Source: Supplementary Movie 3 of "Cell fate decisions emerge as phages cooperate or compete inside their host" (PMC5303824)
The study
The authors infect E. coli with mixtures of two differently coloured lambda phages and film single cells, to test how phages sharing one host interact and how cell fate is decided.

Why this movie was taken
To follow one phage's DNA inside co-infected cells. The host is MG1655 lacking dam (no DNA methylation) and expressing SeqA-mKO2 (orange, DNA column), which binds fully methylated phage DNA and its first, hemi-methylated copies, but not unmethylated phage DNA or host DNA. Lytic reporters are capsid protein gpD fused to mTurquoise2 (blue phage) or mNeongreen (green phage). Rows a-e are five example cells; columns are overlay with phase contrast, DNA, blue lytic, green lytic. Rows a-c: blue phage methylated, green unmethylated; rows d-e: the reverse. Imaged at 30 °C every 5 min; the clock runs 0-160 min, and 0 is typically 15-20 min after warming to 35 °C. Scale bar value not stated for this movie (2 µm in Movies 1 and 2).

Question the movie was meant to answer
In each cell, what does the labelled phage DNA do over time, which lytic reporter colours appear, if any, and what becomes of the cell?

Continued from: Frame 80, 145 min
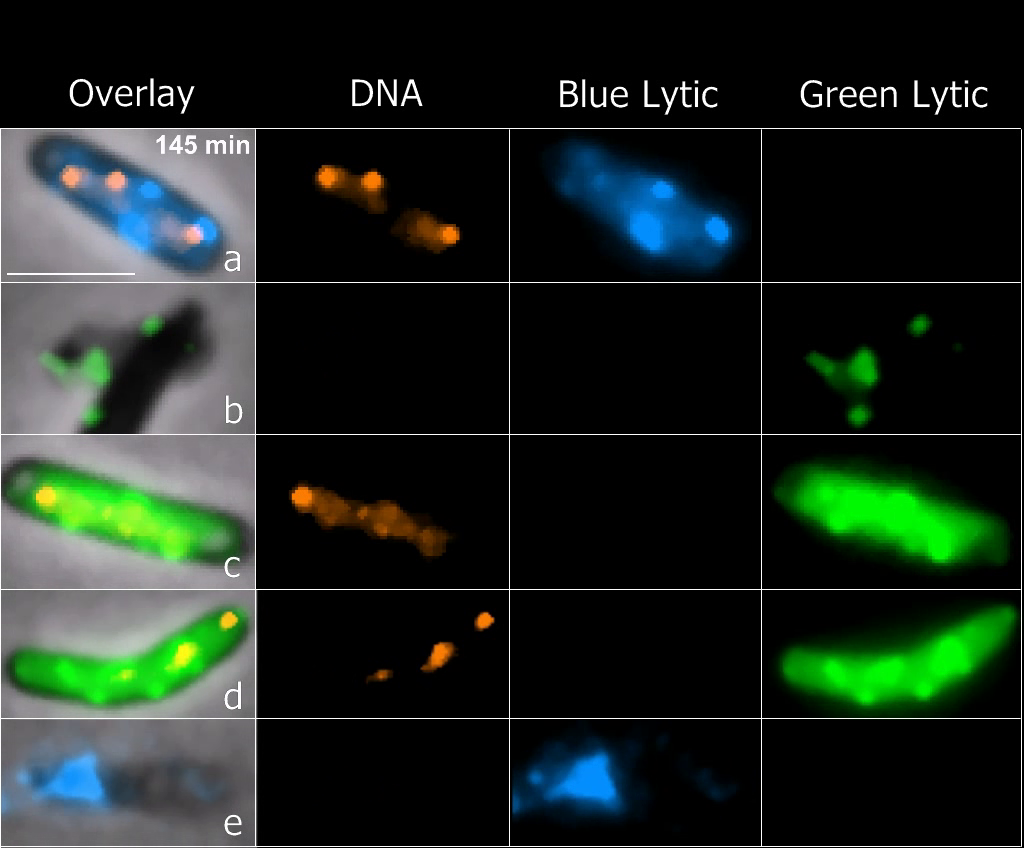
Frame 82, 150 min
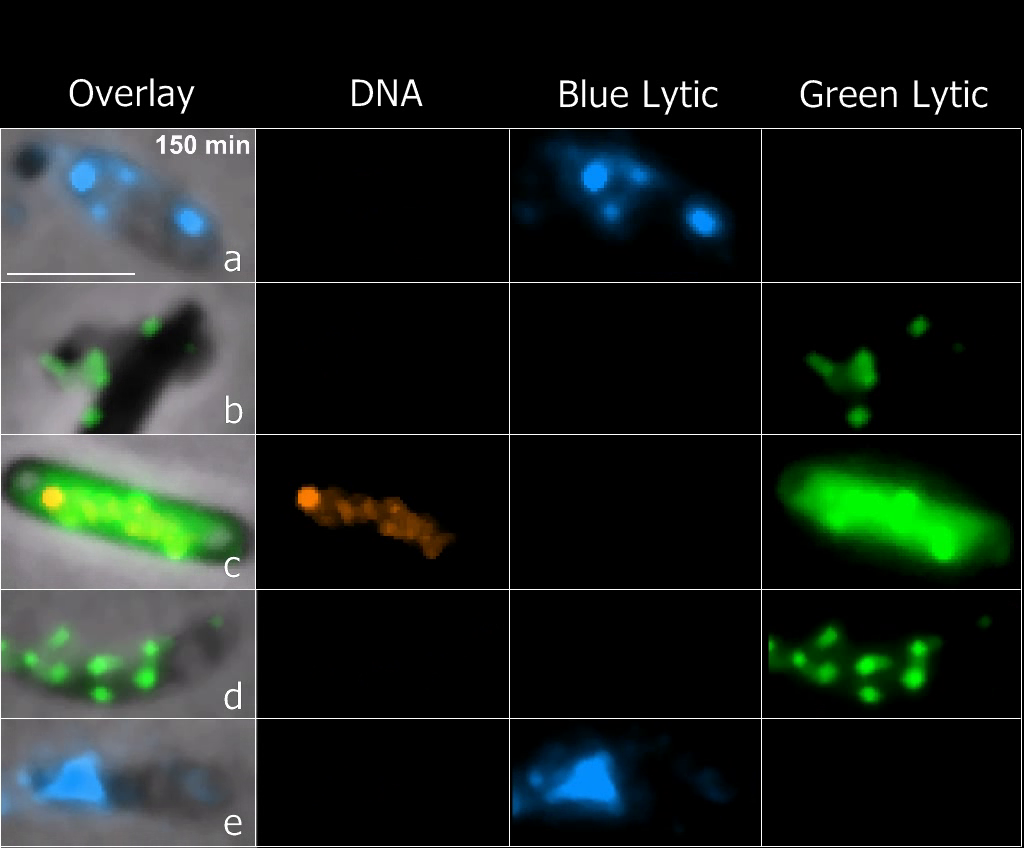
Cells a and d complete the lytic cycle, both bursting between 145 and 150 min, about 75 min after gpD became detectable in d and almost 90 min after the first trace in a. Their envelopes give way to pale ghosts and diffuse gpD is lost, presumably released with phage particles. Several compact gpD clumps remain, some beyond d's former outline, so capsid protein had probably gathered into real aggregates or assemblies. The foci and haze of the mKO2 channel disappear from both cells, as expected if the reporter and DNA disperse. In each, the tracked phage that had separated copies supplied the only visible gpD, opposite to b and e.

I earlier blamed slow late expression for a's delay, but d looked full of gpD and burst in the same interval, so gpD brightness predicts lysis poorly. The three hosts with apparently replicated tracked DNA all outlast b and e, though five cells cannot establish a rule. Among genetically alike lysogens, lysis time also varies from cell to cell, more so when the late promoter is weak [PMC3166277].

Cell c remains intact and full of green gpD, with no blue gpD despite its polar mKO2 focus and persistent streak.

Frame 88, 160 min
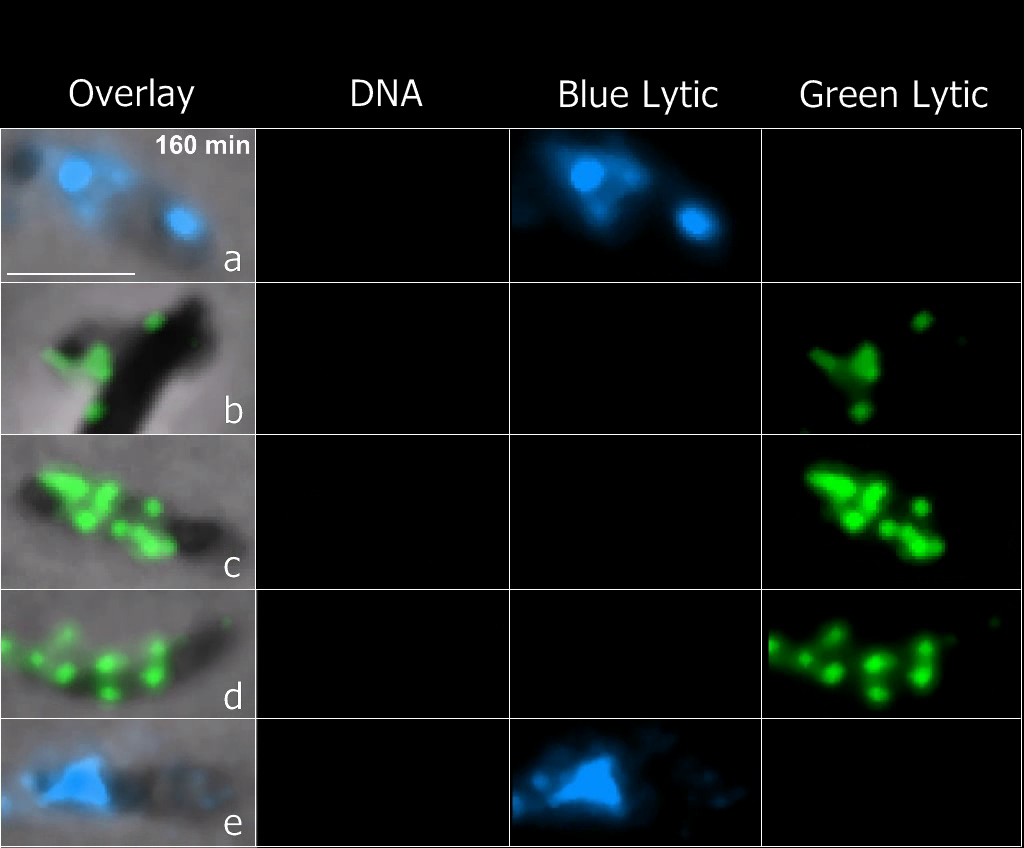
Cell c completes the lytic cycle last, bursting between 155 and 160 min, about 85 min after its gpD-mNeongreen became detectable. It was intact at 155 min; now a pale, shrunken ghost holds compact gpD clumps, while diffuse gpD has escaped, presumably with phage particles.

The mKO2 streak, which had strengthened at 155 min, vanishes at lysis along with the polar focus. The gpD clumps, still at the top of the display range, give no mKO2 signal, further evidence against bleed-through. Loosely bound SeqA or soluble mKO2 from the blue phage's lysogenic reporter would both be lost when the cell opened, and this movie cannot separate them.

Cell c never shows blue gpD despite apparent blue DNA replication, so copying a genome did not guarantee detectable late expression. Perhaps green genomes outcompeted it for replication or transcription machinery, or the blue phage turned toward lysogeny in a host the green phage then burst. All five hosts end in lysis, each with one visible capsid colour: the tracked phage's in a and d, its partner's in b, c and e. The other remnants persist, with a's gpD clumps spreading and brightening.

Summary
Lambda injects its DNA, replicates it, makes capsids and, through holin and endolysin, bursts its host. Because this host lacks Dam, SeqA-mKO2 marks only the original strands of the methylated phage, so lasting separation of foci suggests replication, while later copies stay unseen. Cells a, b, d and e held labelled DNA at 0 min; c gained it by 10. Labelled copies resolved in d from 30 min, probably in c over the same period, and in a by 45. In b and e the tracked genome never visibly separated.

Every cell made detectable capsid protein of one colour: green in b from 50 min, faint blue in e and a trace of blue in a at 60, and green in c and d from 75. Cell b burst at 90–95 min, e at 100–105, a and d at 145–150 and c at 155–160. Diffuse gpD then escaped, while clumps persisted around the remnants.

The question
The movie answers this partly: fates and reporter colours are clear, replication is inferred. All five cells lyse (95, 105, 150 and 160 min). In b (methylated blue) and e (methylated green), the tracked DNA stays one focus and only the partner's gpD appears (60 and 95 min). In d and a, tracked copies separate (30 and 45 min) and only that phage's gpD appears (95 and 145 min). In c, blue foci multiply but only green gpD appears (95–160 min). Genomes in one cell can therefore behave differently. Unresolved copies could hide in b or e, where e's focus briefly swelled at 85–90 min; several genomes may have entered a or c, and the partner's presence in a and d is never shown.

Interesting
1. Cell c's blue genome apparently replicates without visible capsid expression. The green phage may outcompete it after its first replication, the blue phage may have turned toward lysogeny, or its DNA may be defective or its gpD too dim. Confidence is low: one cell. Labelling both phages' DNA and adding early, late and lysogenic transcript reporters would separate these.

2. Cells b and e burst about 45 min after gpD became detectable, but d, c and a took about 75 to 90. The slow three are those with separated tracked DNA, and c and d were as gpD-bright as b about 20 to 30 min before they burst. Three lytic cells in this study's Movie 2 took about 60 to 85 min, so b and e may simply be fast; lysis time is known to vary between like cells [PMC3166277]. The difference is clear, its cause is not. Test with a holin reporter and lysis times from many cells, swapping methylation and colour.

3. The DNA channel gains haze or a streak in a and c from 120–125 min, and extra spots in d from 135, though labelled strands cannot multiply. Bleed-through is unlikely, because equally bright gpD in b, and in d at 125 min, gave none. Looser SeqA binding is possible, but so is the blue phage's lysogenic reporter, cI-mKO2, which shares this channel in Movie 5 and rises late in gpD-making cells of Movie 4. If so, some of these hosts attempted both fates. Confidence is moderate that it is not bleed-through, low between the rest. Test with phages lacking cI-mKO2, and with the same phages in hosts lacking SeqA-mKO2.

